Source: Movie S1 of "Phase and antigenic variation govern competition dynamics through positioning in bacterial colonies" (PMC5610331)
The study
The authors grow gonococcal colonies on agar as a simple model biofilm and ask how type IV pili, which mediate attraction between cells, and genetic variation in pilus genes (phase and antigenic variation) relate to where bacteria sit in a colony and how they compete.

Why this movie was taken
It follows a whole wild-type colony live. Two piliated strains carrying the wild-type pilE (major pilin) gene, red wt (Ng106) and green wt (Ng165), differ in their fluorescent reporter, which has no significant effect on exponential growth rate. They were mixed 1:1 and applied as a small droplet to an agar plate at 37 °C with CO2. Red and green show which strain the cells descend from; they do not report piliation. Fluorescence is overlaid on brightfield. Each frame is stitched from a grid of fields (40× objective, 208 positions, about 3.25 × 3.04 mm), one every 30 min; the printed clock (hours:minutes) runs from 00:00 to 24:00. Scale bar 500 µm.

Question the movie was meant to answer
How does the colony grow from the droplet over time, and how are the two colours distributed across it and at its edge?

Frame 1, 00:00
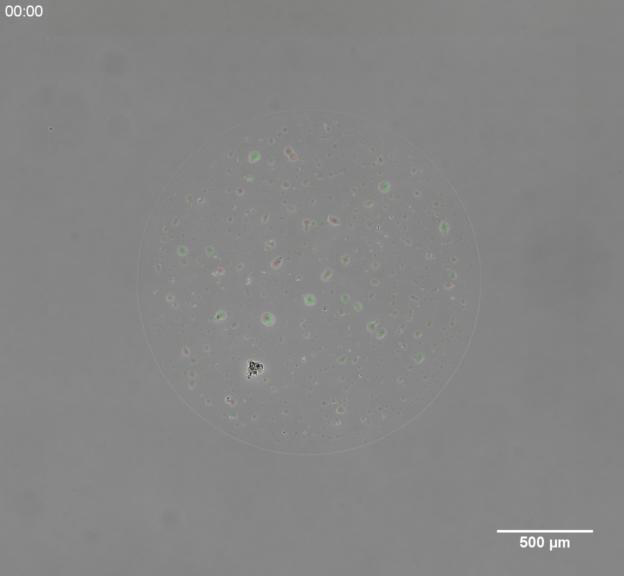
Two piliated strains of *Neisseria gonorrhoeae*, Ng106 and Ng165, have just been seeded together on agar. The roughly 1 µm cocci carry type IV pili, polymers of the major pilin PilE. In other work, these pili extend, bind neighbouring cells or surfaces, and are pulled back by the retraction motor PilT, so cells crawl by twitching and round up into tight microcolonies (PMC4625442). Division then enlarges these clusters, with nutrients entering from the agar. Because both strains carry wild-type *pilE* and their reporters do not measurably alter exponential growth, the labels track ancestry; the study's close-up of this colony (Movie S2) assigns the two reporters the other way round, so the strain names are provisional. The experiment asks how founders fill the inoculated area, how the colony then expands, and which lineages occupy its edge. Piliation can vary within either lineage, but the reporters cannot show that.

The founders are confined within the droplet's rim, about 1.8 mm across, with bare agar outside. The interior looks sparsely seeded here, but in the close-up hundreds of single cells and pairs crowd a band about 20 µm wide along the rim, probably carried there as the droplet dried, with small clusters behind them. Some founders already form aggregates tens of micrometres wide, too large to have grown from single cells since spotting; pilus-mediated clumping before or during spotting probably made them. Several aggregates carry mainly one reporter, and a few appear to carry both. Brightness alone cannot establish the strain ratio. The founders have not yet joined into a continuous colony.

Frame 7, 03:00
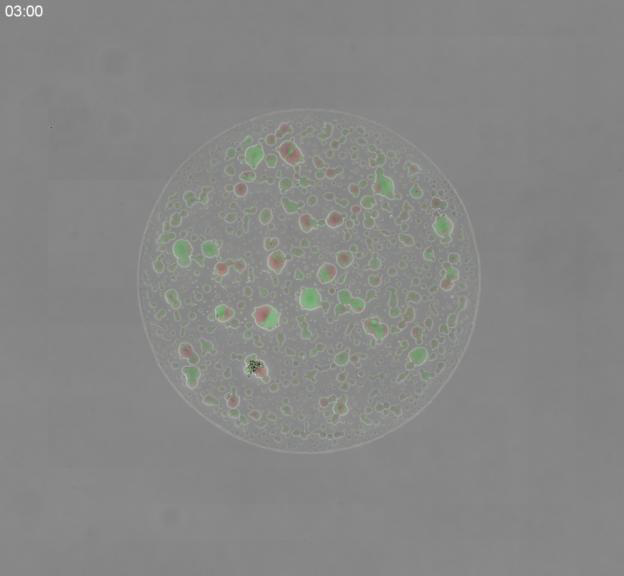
The founders are gathering and growing into microcolonies, and neighbours are beginning to merge. The large aggregates stay where they landed, and the largest Ng165 one near the centre widens from roughly 65 to 115 µm, while many barely visible specks become distinct clusters. Enlargement is modest in the first hour and conspicuous after about 01:30, as expected of exponential division, although a short lag after plating could contribute. Just right of that aggregate, two Ng165 clusters join through a neck by 01:30. Small clusters are more mobile: in the close-up of the edge (Movie S2), neighbouring clusters of a few dozen cells stretch bridges toward each other, fuse within 30–60 minutes and start to round up, and scattered cells become fewer between them. Rearrangement this fast, before much growth, is probably pulling by retracting pili rather than division alone.

In the large mixed aggregate, Ng106 and Ng165 both expand but remain in adjoining domains, so descendants mix little over these hours. Pilus adhesion and local division could both keep relatives together. Colony expansion has not begun: the bacteria remain inside the original rim, still filling the inoculated area.

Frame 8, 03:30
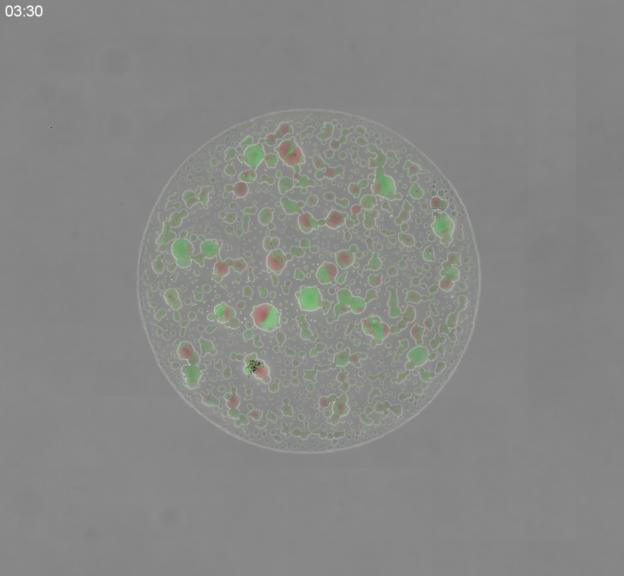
Microcolony coalescence is continuing, and clusters now join across strain boundaries. In the lower left, an Ng106 cluster with a small neighbour was separated from an Ng165 cluster by a narrow gap at 03:00, and they are now connected. Above the centre, two clusters rich in Ng106 are nearly or fully linked through a small cluster between them. The larger bodies hardly move, so growth into the gaps probably brings neighbours into contact, with pili then binding and pulling on them. Because both strains carry wild-type *pilE*, no adhesive preference for their own reporter is expected.

Existing aggregates widen only slightly, the central Ng165 one by perhaps 10%. If its height grew in proportion, that would be roughly a third more volume, plausible for continued division, but height is not visible here. The large mixed aggregate keeps its sharp Ng106–Ng165 boundary, so joining has not produced visible mixing. Bare agar still separates many clusters, and none has crossed the rim.

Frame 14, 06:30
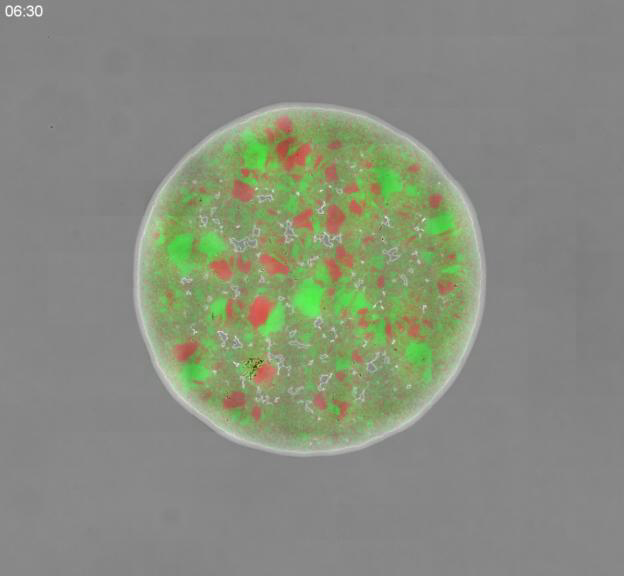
The separate microcolonies have become one nearly confluent colony, which is only beginning to spread beyond the droplet. Bridges link clusters into a network by about 05:00, with the outer zone filling before much of the interior, as expected from the dense band of founders left along the rim. The open network then shrinks to isolated holes, and only small patches of bare agar remain. From about 05:30–06:00 the margin thickens, and by 06:30 it lies roughly 20–25 µm beyond the original rim. Most of that new strip is not yet bacteria: the close-up (Movie S2) shows a smooth, cell-free pale band there, probably a moist film around the colony. The packed cells behind it have advanced only about 10 µm, presumably pushed by division, and a few small, loose clumps are starting to emerge from them into the band.

The large founder aggregates stay in place as single-strain domains, now angular where growing neighbours meet. The central mixed aggregate still keeps its Ng106–Ng165 boundary, so confluence has not stirred the lineages. Around them, and at the edge, both strains form a fine mosaic, consistent with many small founders. Both reporters brighten, probably as cells pile up, although reporter accumulation per cell could contribute.

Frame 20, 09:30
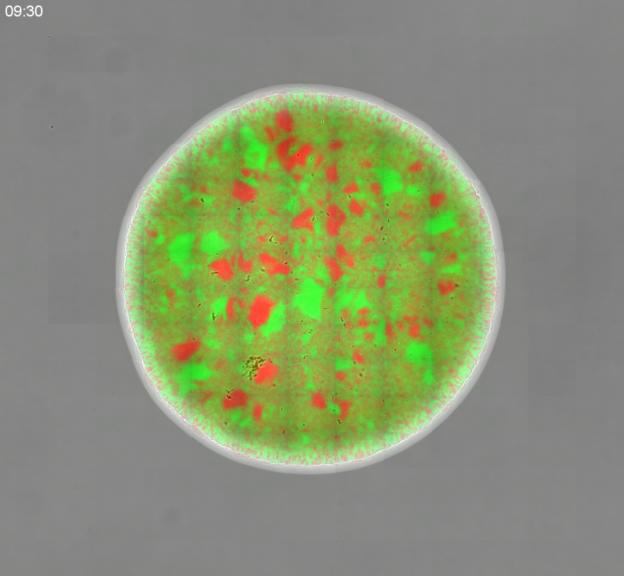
The colony has completed its confluent layer and now spreads steadily outward. The last gaps close by about 08:00–08:30, while the outer margin advances about 95 µm over the three hours, enlarging the outline from about 1.9 to 2.1 mm across. The advance is nearly constant, about 30 µm per hour, which suggests that growth in a peripheral zone feeds spreading. Interior cells can still divide and pile up, consistent with the brightening of both reporters.

The large interior domains barely move or widen, so crowding now confines them, and the mixed aggregate keeps its boundary. From about 08:00, Ng106 and Ng165 form fine, roughly radial streaks behind the edge, probably because advancing cells leave descendants behind them.

The pale rim outside the streaks is a second zone. In the close-up (Movie S2) it is a smooth band, probably a moist film, some tens of micrometres wide by 09:30. Loose clumps leave the packed body at several points, spread into the band and by 09:30 link into a patchy fringe beyond a sharp boundary. Each clump is mostly of one strain, so separate small groups of cells from both lineages already hold the outermost positions. Weak cohesion in these cells is one possible reason, but piliation is not visible.

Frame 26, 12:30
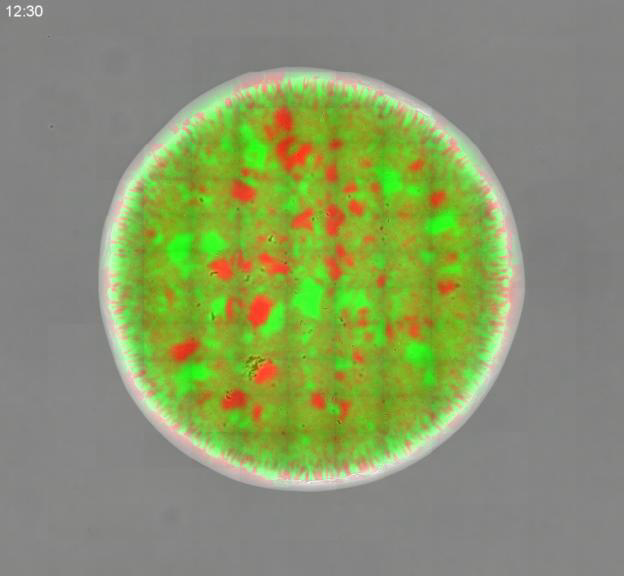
The colony keeps spreading from its periphery, and its frontier is sorting into larger patches of related cells. The margin advances about 90 µm in three hours, still about 30 µm per hour, widening the colony from about 2.1 to 2.2 mm. This steady pace fits growth confined to an edge zone of roughly constant width. The interior domains stay locked in place, so confluent cells there contribute little visible outward movement.

Near the edge, the radial Ng106 and Ng165 streaks lengthen and coarsen. Probably only frontmost cells found the next strip of colony, so chance eliminates some lineages and widens others. From about 11:30, the pale rim gains stretches dominated by one reporter: Ng106 on the right and lower left, then Ng165 at the upper left by 12:30. In the close-up of the upper-left edge (Movie S2), the loose clumps ahead of the packed body merge into a continuous layer of cells, which reaches the outer edge of the pale band by about 12:00–12:30. Blocks of one strain then lie side by side there, up to about 100 µm wide, in front of finer streaks and across a sharp boundary. The rim therefore descends from relatively few clumps that left the body early. The outline also develops shallow bulges, perhaps from small differences in local spreading. Less adhesive pilus variants could contribute, but the reporters cannot show this. Both strains still hold the front.

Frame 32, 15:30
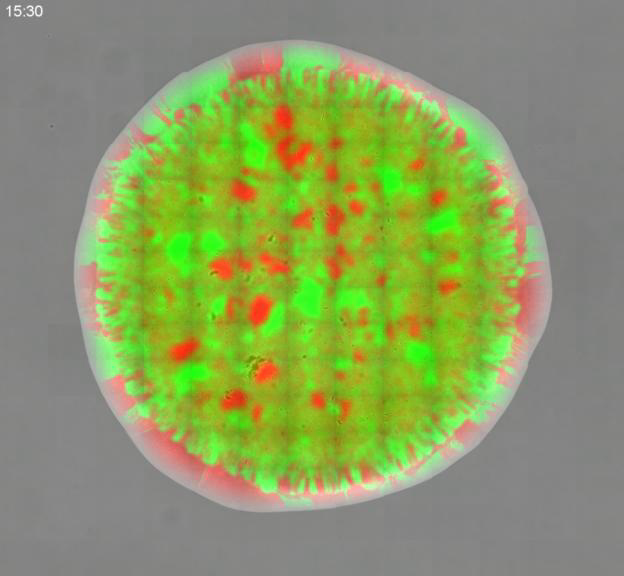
The thin outer rim, split into broad sectors of mostly one strain, is now outrunning the denser body behind it. The outer margin advances about 130 µm in three hours, taking the colony from about 2.2 to 2.5 mm across, and speeds up from the earlier 30 to nearly 50 µm per hour. The dense body advances only about half as far, so the rim widens to about 100–200 µm in places. The acceleration begins as rim cells reach the front all around the colony, so the rim now probably sets the pace.

At the lower left, an Ng106 sector spans the tips of many mixed streaks, including Ng165 ones. Its cells therefore probably spread sideways along the rim and cut those lineages off. Bulges advance about 145 µm, against 95–120 µm in the notches between them, and sectors of both Ng106 and Ng165 form bulges, so neither strain has a general advantage. In other work, newly arisen gonococci with fewer or no pili near the front were expelled from the colony and spread along its edge, although ordinary piliated clones also formed narrow sectors (PMC4625442). Similar weakly attracting variants arising in both lineages could have founded these broad, fast sectors, though piliation is not visible here. The interior domains stay locked in place.

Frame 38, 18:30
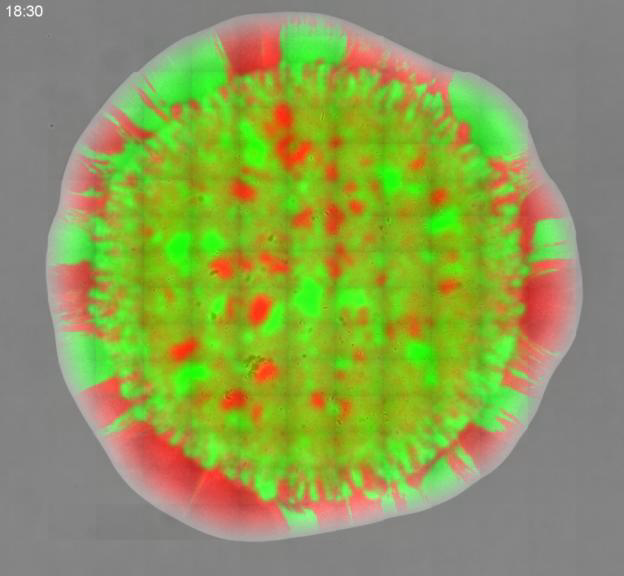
The thin rim now does nearly all the spreading, while the dense body has almost stalled. The outer margin advances about 150 µm in three hours, widening the colony from about 2.5 to 2.8 mm, whereas the dense body's finger-like edge gains only a few tens of micrometres. The rim is therefore roughly 200–300 µm wide in many places. Its inner parts brighten in both reporters, probably because cells thicken the layer behind the front.

Ng106 and Ng165 sectors extend outward with largely sharp, roughly radial borders, so descendants inherit positions at the front and mix little. Ng106 holds the larger share of the rim, roughly 60%, but both strains have broad sectors. Bulges grow in sectors of both strains, while finely streaked, mixed stretches lag in notches at the upper and lower right. Such persistent local differences fit heritable faster spreading, probably through weaker pilus attraction, though uneven agar or nutrients could contribute. A faint line inside the large lower-left Ng106 sector carries extra Ng165 signal, so it is probably a narrow Ng165 lineage, a few cells wide, trapped between Ng106 neighbours and carried outward with them.

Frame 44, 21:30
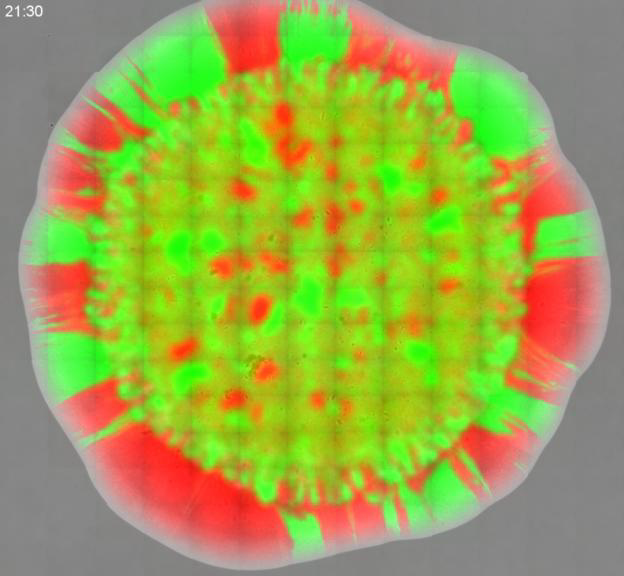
The thin rim keeps invading bare agar while its older parts thicken. The outer margin advances about 140 µm in three hours, slightly less than before, so the colony now spans about 3.1 mm and has grown past the top of the imaged field. Because the dense body's finger-like edge barely moves, the rim now reaches roughly 300–450 µm wide. Both reporters brighten strongly in its inner half but fade toward the edge, probably because fresh growth spreads thinly and later divisions stack cells behind it; reporter maturation could add to this.

Ng106 and Ng165 sectors extend outward along nearly fixed borders, so the rim preserves a record of ancestry at the front. The bulges persist, but notches now advance at roughly 80–90% of their speed, suggesting that much of the lag arose earlier or that faster-spreading variants now occupy much of the front. At the lower right, narrow Ng165 streaks still run to a notch beside the large Ng106 bulge, so some minor lineages survive between expanding sectors. Both strains still hold the edge.

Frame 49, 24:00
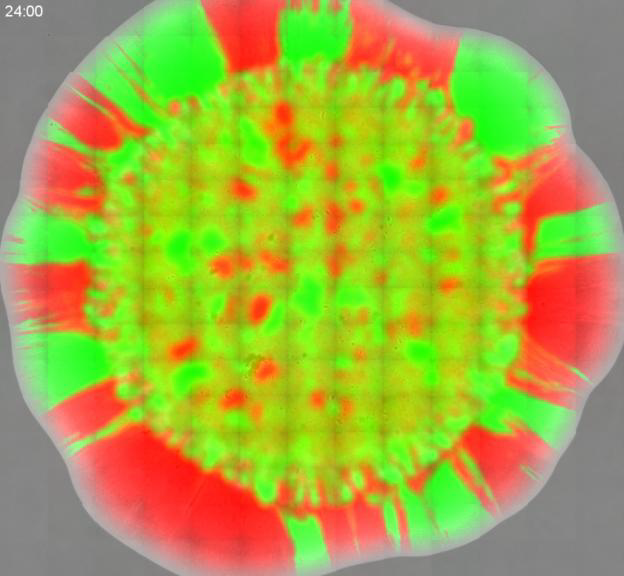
The thin rim is still invading bare agar, and the dense body behind it is static. The margin advances roughly 100 µm in two and a half hours, about 40 µm per hour, possibly a little slower than before. The colony now spans at least 3.25 mm and runs out of the imaged field on several sides, with a rim about 400–550 µm wide whose bright, thickened zone keeps extending outward.

The notch between the upper-right Ng165 bulge and its Ng106 neighbour sharpens although it advances too. Rounded fronts spreading at similar speeds would meet in such cusps, so the notch need not hold slower cells. Short minority streaks are clearer inside single-strain sectors, including Ng165 within lower-right Ng106, perhaps rare cells carried at the front.

Both strains still share the edge, in broad sectors around a finely mixed interior. Weakly attracting pilus variants in both lineages remain a plausible cause, but testing that requires measuring piliation or sequencing *pilE* from the rim.

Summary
Gonococcal growth, pilus-mediated cohesion and access to open agar probably together shape this colony. At 00:00, Ng106 and Ng165 lay as scattered cells and aggregates inside a 1.8 mm droplet footprint, with single cells crowded along its rim. They gathered and grew into microcolonies that merged within and across strains by 03:30, were nearly confluent by 06:30, and had closed the last gaps by about 08:30. Large founder clusters then stayed in place as single-strain domains, as expected if crowding and adhesion prevent mixing.

From about 06:00 the margin spread outward at about 30 µm per hour, leaving fine radial streaks of both strains. At first its outermost strip was mostly a cell-free band, probably a moist film, into which loose, mostly single-strain clumps emerged (close-up, Movie S2). By about 12:00 these had merged into a thin rim of single-strain stretches. By 15:30 the rim was outrunning the dense body, and by 18:30 it did nearly all the spreading, at about 50 µm per hour, while older rim thickened behind. Spreading then slowed to about 40 µm per hour. By 24:00 the colony exceeded 3.25 mm, with a static, finely mixed body inside a sectored rim.

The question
The movie answers the descriptive question clearly. The colony fills the droplet area by microcolony growth and merging (00:00–08:30), then expands from its periphery. Both strains remain finely mixed in the interior, with scattered single-strain domains (12:30). At the edge, short mixed streaks give way to broad, nearly single-strain sectors with sharp, roughly radial borders (18:30, 24:00). Both strains hold sectors and bulges, split roughly 60:40 at 18:30, so neither reporter lineage takes over the front.

It only partly addresses the wider study. Sectors overtaking mixed streaks fit heritable, faster-spreading variants, perhaps with weaker pilus attraction, but piliation and *pilE* sequence are not shown. Movie S2 shows the same patches with the two reporters exchanged, so which lineage is Ng106 is uncertain; none of these conclusions depends on it. The final margin partly leaves the field.

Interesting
1. The rim's sectors trace back to loose clumps that left the packed body at several places, in both lineages, from about 06:30, hours before sectors are obvious in this movie. This could mean frequent pilus variation, or variants already present among the founders; a shared physical trigger, such as cells loosening in the surrounding film, is also possible. In other work, variants with fewer or no pili spread along the colony edge, while piliated clones formed narrower sectors (PMC4625442). The clumps are clear in one close-up, their cause uncertain. Sequencing *pilE* and imaging pili across sectors, and repeating with variation-locked strains (for example G4 mutants, PMC13463697), would help.

2. The dense body's finger-like edge nearly stalls while the rim accelerates. Strong cohesion might hold piliated cells back, or the rim might deprive them of nutrients and space. I am confident of the stall, not its cause. Growth reporters, and removing the rim locally, could separate these.

3. Minority streaks persist inside sectors, including a faint line in the large lower-left Ng106 sector that carries a slight excess of Ng165 signal. They are probably rare cells carried outward at the front between faster neighbours. The streaks are certain, their origin less so. Confocal imaging, barcoded lineages and sampling either side would test it.

